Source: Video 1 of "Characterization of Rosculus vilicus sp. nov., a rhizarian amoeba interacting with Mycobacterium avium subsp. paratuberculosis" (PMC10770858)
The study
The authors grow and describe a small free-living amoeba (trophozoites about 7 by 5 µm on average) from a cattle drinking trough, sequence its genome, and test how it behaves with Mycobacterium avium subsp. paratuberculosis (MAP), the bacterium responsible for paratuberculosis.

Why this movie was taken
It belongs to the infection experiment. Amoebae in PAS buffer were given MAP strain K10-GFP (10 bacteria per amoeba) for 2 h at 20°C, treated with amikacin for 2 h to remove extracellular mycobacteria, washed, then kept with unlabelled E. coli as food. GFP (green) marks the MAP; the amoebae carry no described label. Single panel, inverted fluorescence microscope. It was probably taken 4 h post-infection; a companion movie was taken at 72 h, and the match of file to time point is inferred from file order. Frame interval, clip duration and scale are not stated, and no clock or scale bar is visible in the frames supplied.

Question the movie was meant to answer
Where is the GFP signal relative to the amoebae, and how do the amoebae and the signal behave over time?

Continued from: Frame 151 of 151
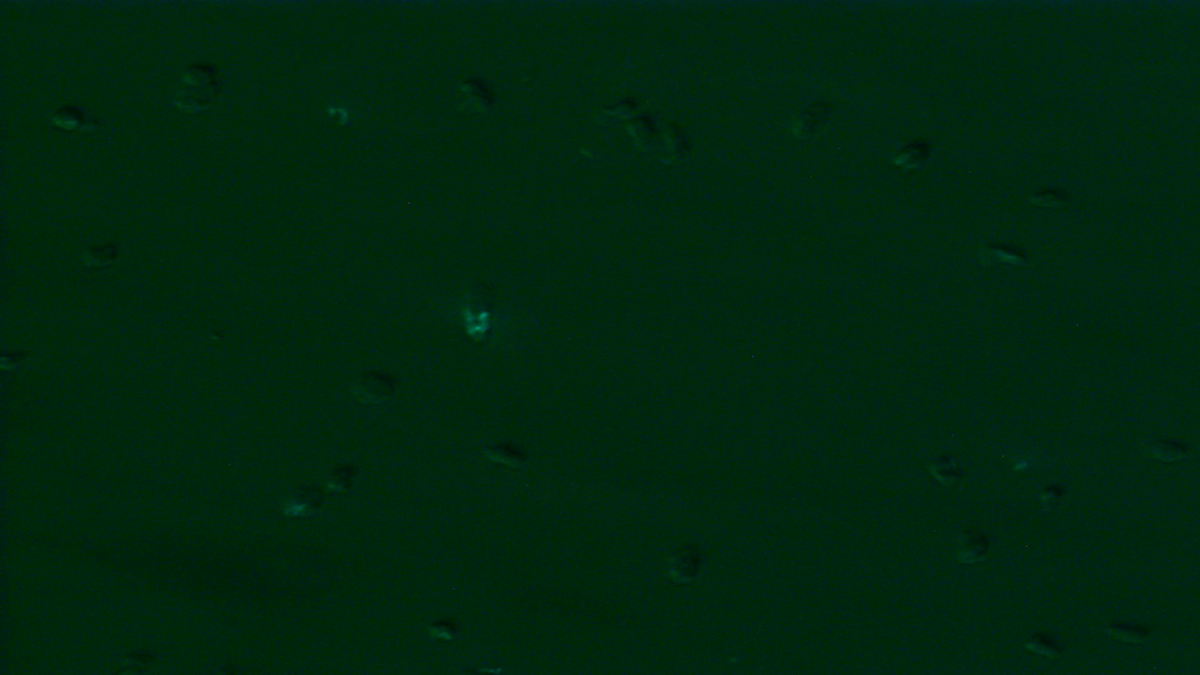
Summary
*Rosculus vilicus* crawls by remodelling its body, probably through actin-driven pseudopods and actomyosin contraction, and normally digests engulfed bacteria in phagosomes. MAP inhibits phagosome maturation in macrophages (PMC8010319), and in another amoeba, *Acanthamoeba castellanii*, the same GFP strain was found in vacuoles, some of them acidified (PMC5811464). Its fate here is not shown. Times are frame numbers, since no interval is given.

At frame 1, GFP-MAP was unevenly distributed: many amoebae had no clear signal, several had one or two foci, and one central body held a cluster. Carriers then crawled independently with their signal, the central one by about two body lengths and the lower-left one by about three. Movement was slow and gradual, so single steps (58-63, 80-85) show little. The central foci rearranged just as gradually, from an arc (60) through looser groups (74-85) and a cup (104-123) to a notched group (151).

Amoebae met and parted repeatedly. An unlabelled pair toward the upper right joined by 39, slid past each other side by side (58-85) and parted at about 91-95. The upper-right carrier reached toward a neighbour (44-60), drew its rear in (63-80), turned along it and left at about 107-110, with MAP still only in the carrier. Free spots turned, bent and drifted slowly. I saw no clear uptake, release, transfer or lysis.

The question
The movie answers this partly. GFP is associated with a minority of amoebae, often toward one end, and a few spots have no visible host. Frames 1, 60, 85 and 151 show the lower-left signal following its crawling, reshaping host; the central cluster also travels, with faint host relief on its leading side, clearest from frame 82. Loaded amoebae remain motile and show no obvious damage: five carriers ended about 0.7 to 3 body lengths from where they started, and seven amoebae without clear signal about 0.4 to 3. Free spots ended less than one body length away.

Co-movement supports carriage, but one optical plane cannot distinguish phagosomes from firm surface attachment. The right carrier's focus fades by the end, so its retention is uncertain. GFP does not prove bacterial viability, and this clip alone cannot show persistence or growth to 72 h. The companion clip, presumed to be 72 h, shows a far more crowded field with only a few obvious GFP foci, but different cells.

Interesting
1. MAP load is very uneven (frame 1). Uptake may vary between amoebae, or one may have met a clump. I am confident of the uneven signal, not its cause. Counting bacteria per cell in confocal stacks, using dispersed and clumped inocula, would test this.

2. GFP often trails the moving host, as in the central and lower-left carriers (104-151) and in the upper-right one as it crosses to its neighbour (63-80) and leaves (107-123). The last moves in another direction, so oblique shading alone does not explain the pattern. It is not a rule: the left-edge carrier keeps its focus ahead of a thin tail (85-112), and the right carrier's focus swings from the edge into the body outline (123-142). Pseudopods may exclude bulky phagosomes, or surface bacteria may be swept rearward. I am moderately confident of the pattern. Membrane and lysosome dyes, with antibody staining of unpermeabilised cells for external MAP, would separate these.

3. Some free GFP spots remain uneaten near amoebae, and the upper-left one repeatedly bends into a hook (69-74, 112-130, 151). It is probably a small flexible chain, perhaps tethered, too large, or simply not encountered. I am fairly confident that it is more than one bacterium, but not of why it is uneaten. Higher-resolution tracking, viability staining and measured uptake of single versus clumped MAP would help.

